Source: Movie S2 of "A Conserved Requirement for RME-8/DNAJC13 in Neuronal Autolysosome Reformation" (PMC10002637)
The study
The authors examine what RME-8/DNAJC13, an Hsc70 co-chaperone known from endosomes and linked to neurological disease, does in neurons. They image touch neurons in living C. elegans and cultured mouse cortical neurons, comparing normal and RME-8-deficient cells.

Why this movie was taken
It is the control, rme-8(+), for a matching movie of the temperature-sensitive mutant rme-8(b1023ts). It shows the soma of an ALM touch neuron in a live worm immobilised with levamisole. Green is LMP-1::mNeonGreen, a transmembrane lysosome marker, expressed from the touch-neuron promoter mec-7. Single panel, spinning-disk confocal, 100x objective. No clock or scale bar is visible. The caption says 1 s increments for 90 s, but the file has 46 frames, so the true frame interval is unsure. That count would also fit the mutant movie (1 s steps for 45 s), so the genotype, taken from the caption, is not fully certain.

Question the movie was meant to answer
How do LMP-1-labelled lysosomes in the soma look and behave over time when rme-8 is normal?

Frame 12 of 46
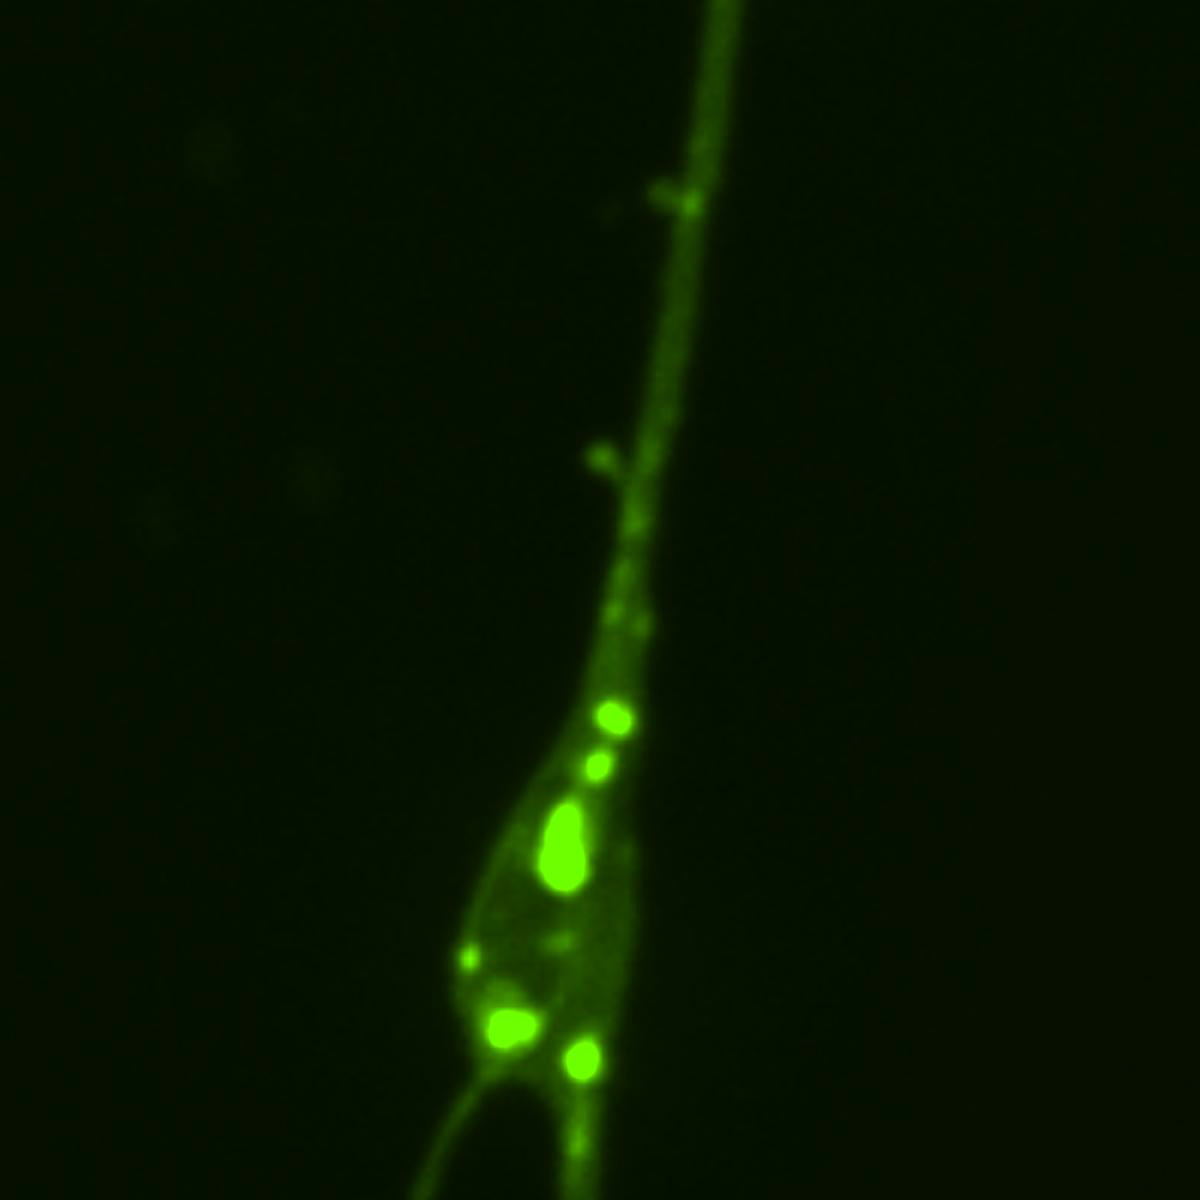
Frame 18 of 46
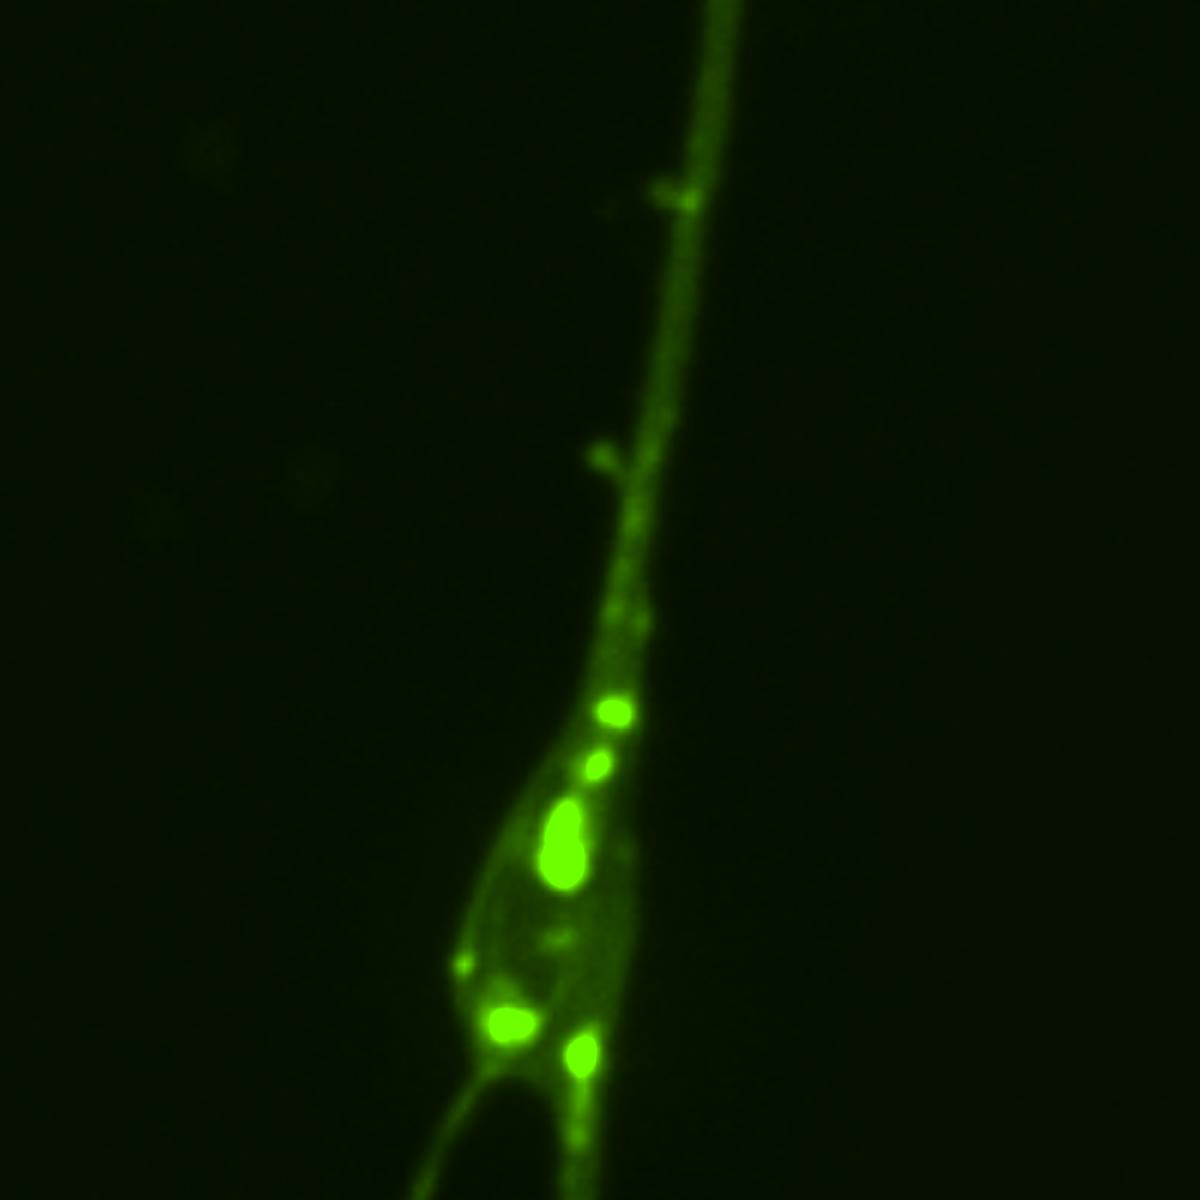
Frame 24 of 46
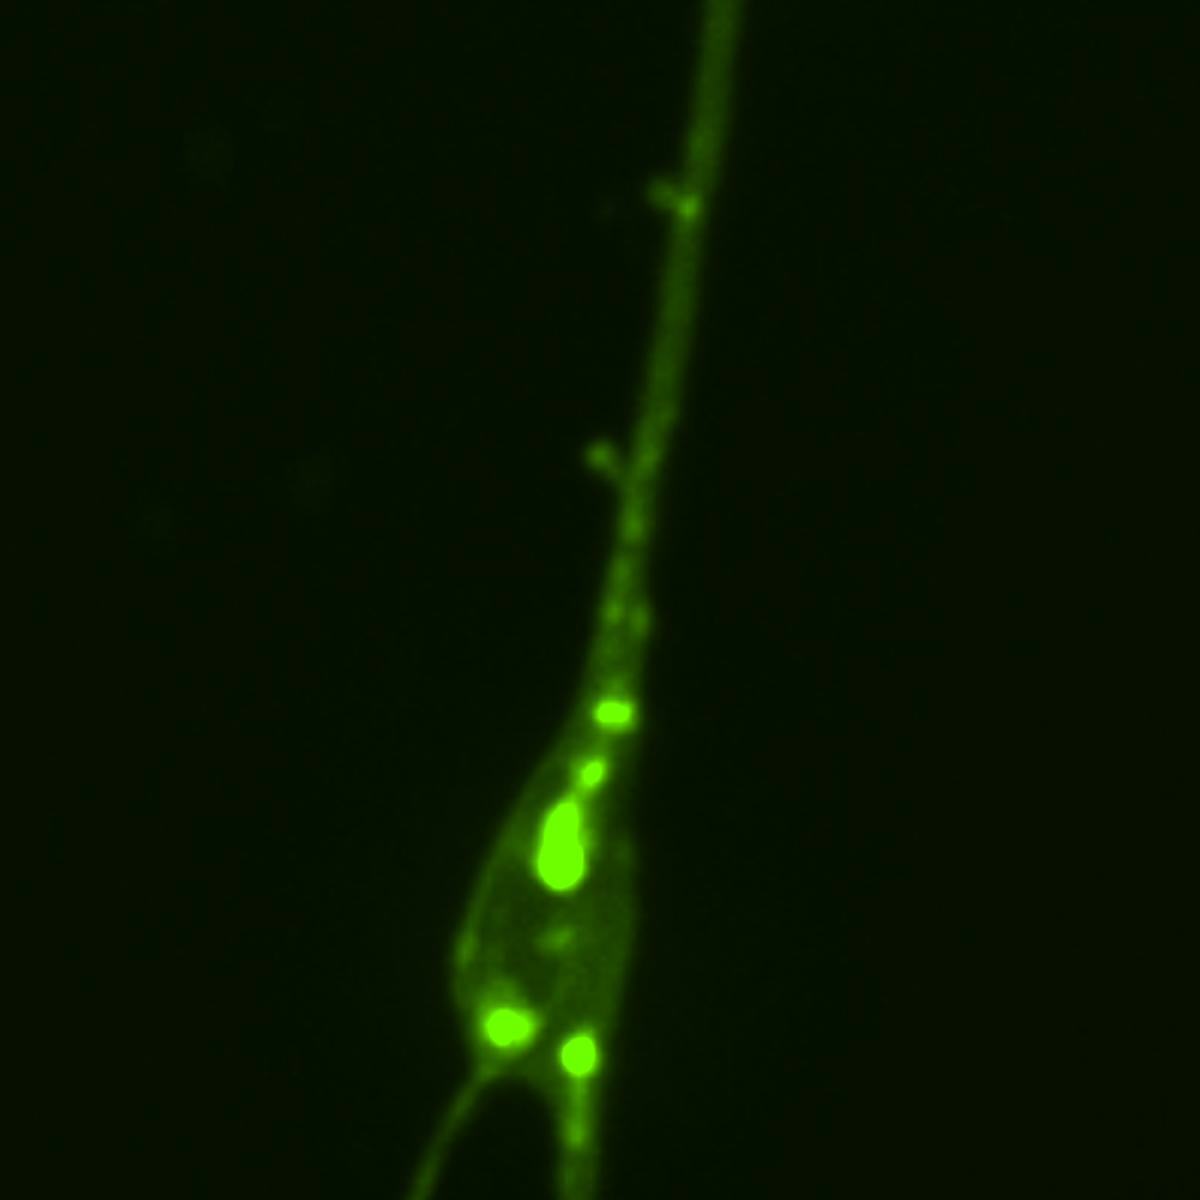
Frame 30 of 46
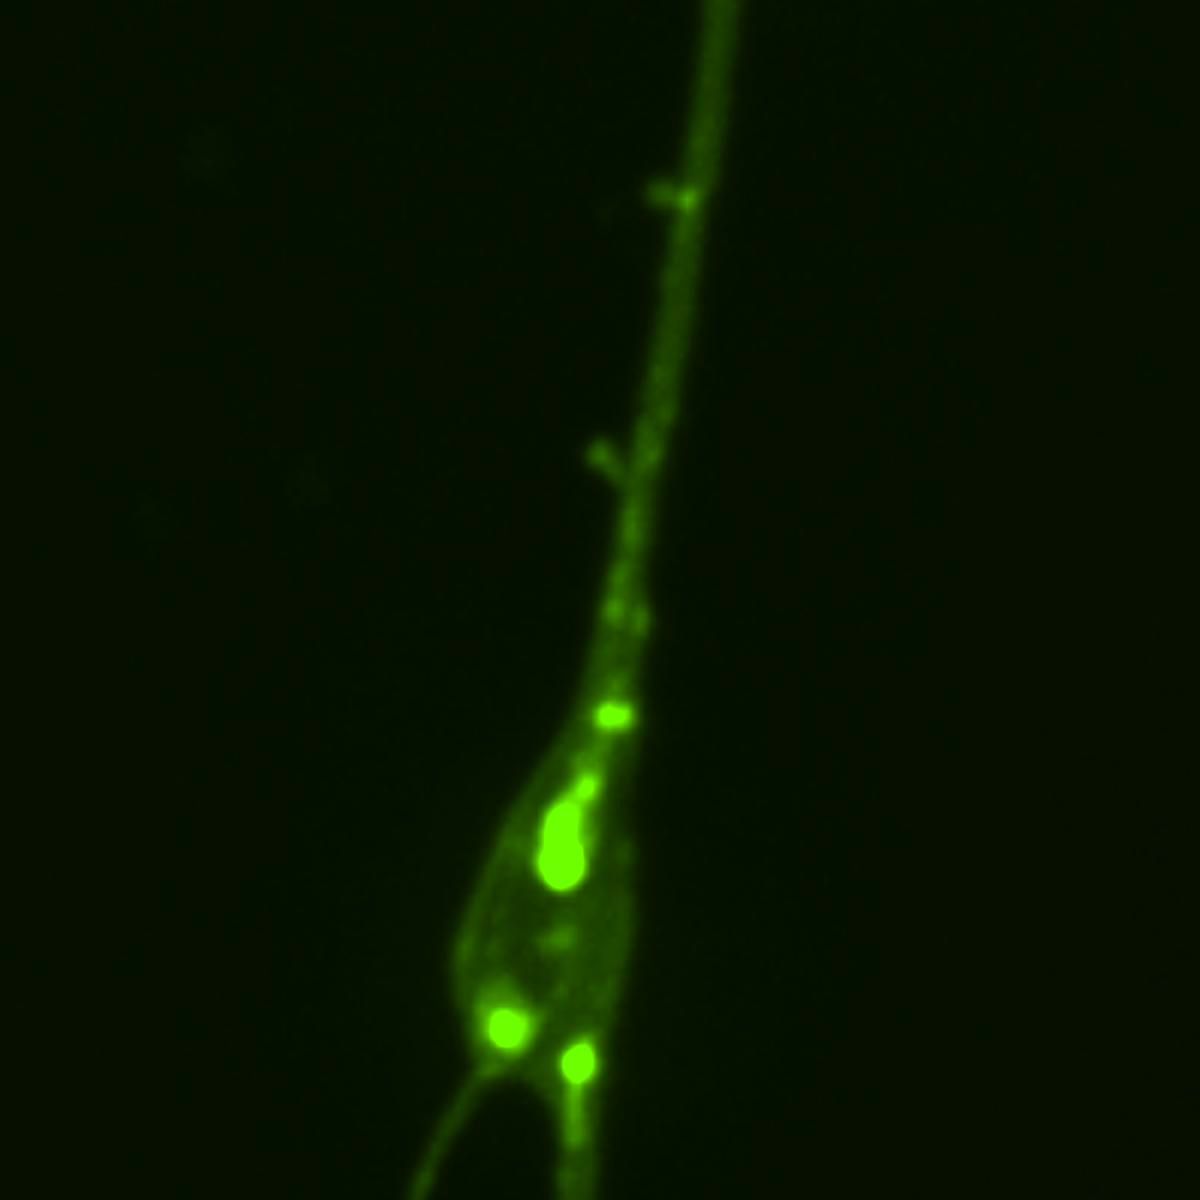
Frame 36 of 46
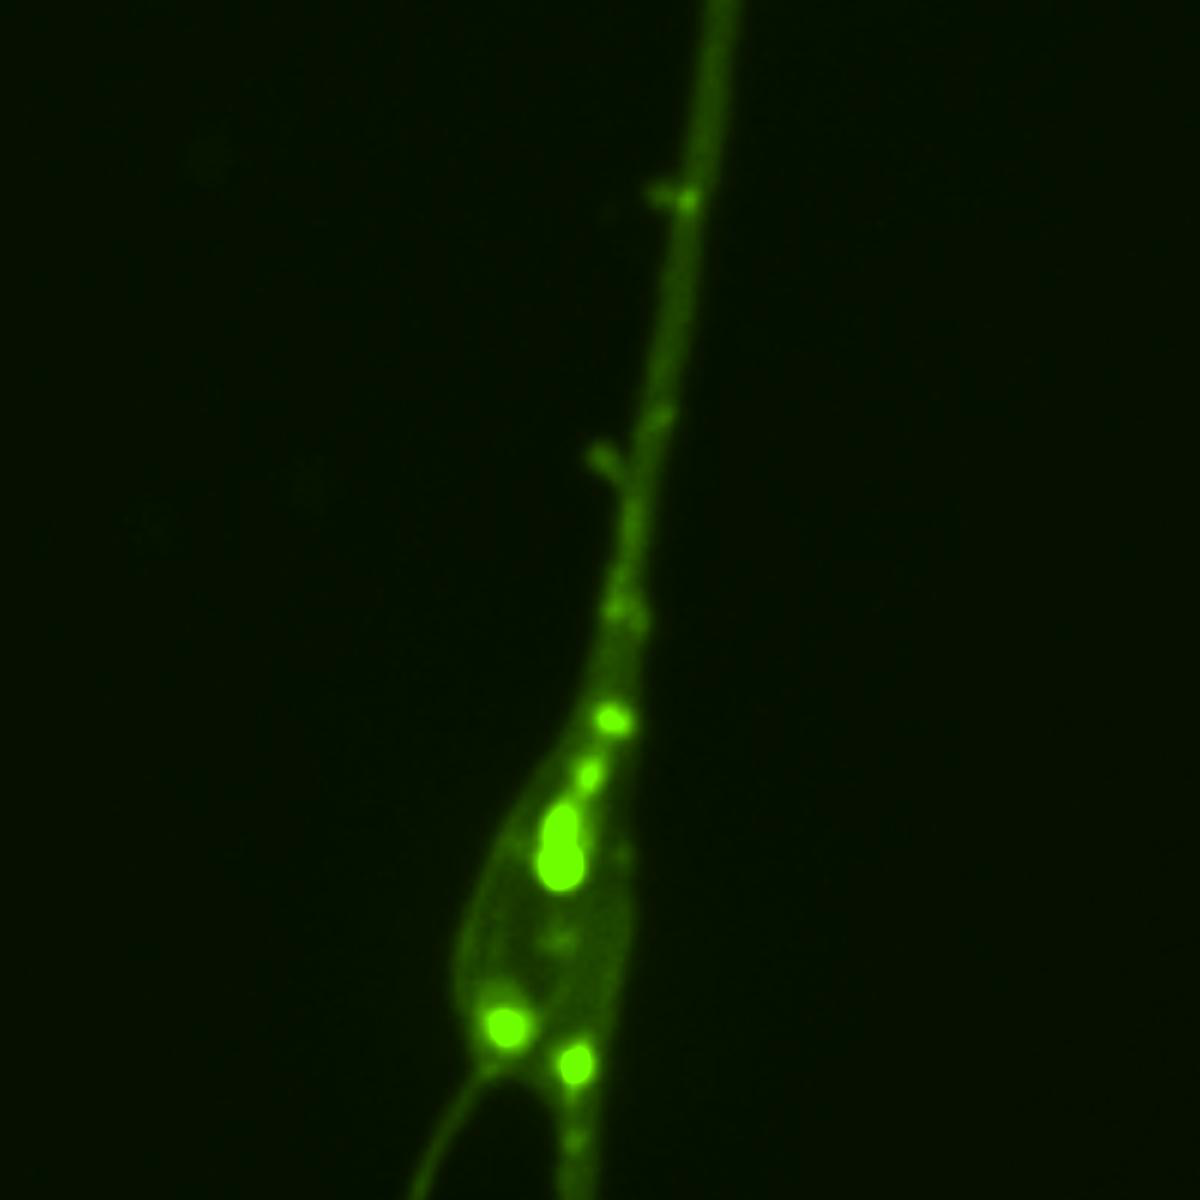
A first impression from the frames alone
Strand loss coincides twice with a brief spindle shape of the parent lysosome, as if the tubule recoils into the body. Seen: in frames 19-20 the strand to the stationary punctum is interrupted and the body becomes drawn out toward the neurite. A strand then reappears. Around frames 32-33 the strand is lost again and the body is again pointed toward the neurite, rounding afterwards. The punctum ahead predates the strand and gains no lasting LMP-1. Inference: the tubule ends by retraction, returning its membrane to the lysosome, and the pointed shape is the intermediate. In known lysosome reformation, tubules can instead be cut into new lysosomes, so a normal neuron that usually reabsorbs its tubules would be informative for what RME-8 does. The alternative is a motor pull that stretches the body while the strand leaves focus. Two events do not establish a rhythm.

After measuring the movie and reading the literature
Lysosome tubules seem reeled back into their parent
In one normal worm neuron, a thin tube that one lysosome pushed into a neurite disappeared twice while the lysosome briefly became spindle-shaped, which fits the tube being pulled back in better than being cut off, although the movie cannot prove where its membrane went.

Tests that would settle this claim, unsaturated volumes and perturbation of motors or dynamin, cannot be run on this file, and a saturation-corrected balance came out inconclusive. What follows concerns one lysosome in one control touch neuron.

The observation is real. The lysosome sends a strand along the neurite to a faint punctum. The strand was lost twice, and in 2 of 2 losses the body became spindle-shaped. Between frames 17 and 19 it lengthened from 43 to 62 px and narrowed from 36 to 33; at frames 31-32 its aspect ratio rose from 1.34 to 1.82 and was 1.24 by frame 36. Drift and repeated frames are excluded, and two larger neighbouring lysosomes stayed within about 2%.

Withdrawal is the best reading because the far end goes first. In event 2 the loss runs inward: outer rows at frame 30, middle at 32, inner at 33-34. In event 1 only the outermost rows go early; the rest empty together at frame 19. The punctum keeps no extra signal.

Several measurements count against it or weaken it. A faint distal signal in frame 19 could be a small released piece, up to about 30% of the loss. Event 2's area gain of 17% lies within changes seen elsewhere (up to 19%). The body is also pointed at frames 3 and 44 without long-strand loss. The strand-body correlation is modest for area (-0.38) and not significant for aspect ratio (p 0.09). A small upper lysosome changed by 24% in event 2. The corrected body flux rises in both events, but later falls by more than that with no strand to receive it. A side arm lost at frame 41 coincides with an 18% larger body, but total signal there hardly changes.

Thus seen: strand loss, its order, and the body shape. Untested: where the LMP-1 goes, and whether elasticity or motors drive it; 'recoil' is not shown.

The source paper partly has this. Its caption mentions tiny transient tubular processes, and the mutant tubule that expands and contracts without severing. Figures 1, 2, 3, 5 and 8 give no dynamics. None of the 3 other movies shows the full event; the mutant tubule shortens but persists, so the claimed relevance to RME-8 has no support here.

The nearest known work, opened, is fly muscle, where lysosomal tubules mainly extend and retract in vivo; motor adaptors for retraction are known in cultured cells. What is left as new is the spindle-shaped parent, 2 of 2 events in one lysosome.

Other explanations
1. Scission with a departing piece as the main outcome: about 12% overall, about 20% for event 1. FOR: rows 1098-1134 empty together at f19; one-frame distal gain of 6,700-13,200, up to about 30% of the loss, about 4 frame-to-frame SDs at the larger value. AGAINST: no distal gain in event 2 (-2,800, within noise), punctum keeps nothing, event 2 graded from the tip. 
2. Motor pull stretches the body while the strand leaves focus: about 12%. FOR: body tip moves 1071 to 1092 px in event 1; a small lysosome also changes in event 2; depth is not shown. AGAINST: graded tip-first loss with near-end brightening; two larger lysosomes steady. 
3. Strand is a separate vesicle that fuses with the body: about 8%. FOR: inward movement; in f12-16 the near strand is dim while the far part is bright. AGAINST: at f6-10 and f20-24 the strand grows outward from the body. 
4. Spindle area only a saturation effect: may explain part of the area gain, not the length gain with narrowing or the strand order (inference). 
5. Drift, repeated frames, whole-frame focus: rejected.

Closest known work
Nearest, opened in passages: PMC4574298, fly muscle tubular lysosomes in the living animal: extension and retraction of individual tubules is the dominant activity, with scission and fusion also seen. Same: retraction in vivo. Differs: muscle network, no parent-body shape.
PMC12459091 (opened, passages): JIP4 elongates and RILPL1-dynactin retracts lysosomal tubules. Differs: LRRK2 and damage, cultured cells.
PMC10002637 (source, opened): transient processes in control, expanding and contracting tubule in mutant; no fate of control tubules.
PMC7773396 (opened, passages): reformation tubules undergo scission, the contrasting fate.
PMC8632344 (opened, passages) and PMC10621996 (opened, passages): tubule counts, scission factors, motile tubular lysosomes; no retraction passage returned.
PMC10317969 (opened): no match.
PMC11188082: not opened (preprint of PMC12459091).
PMC11062384: published version of the source, not in the open collection, unread.
Left as new: only the spindle-shaped parent accompanying tubule loss, 2 of 2 events in one control neuron.

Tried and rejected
Direct budget: event 1 (f18 to 19) strand -35,800, punctum band -9,300, distal +13,200, body +35,200; event 2 (f31 to 34) strand -42,500, punctum band -4,900, distal -1,800, body +33,100; signs agree but the body is saturated. Flank-based correction: right direction in both events but unstable. Third event: a box containing body and arm shows almost no change at f40-41 (724k to 727k), which neither proves nor excludes transfer; the flank estimate jumps 376k to 478k, far more than the arm could supply, so it is unreliable there. Fixed-threshold tip tracking unstable in f12-17. Lasting gain by the punctum: rejected. Rhythm: not testable.

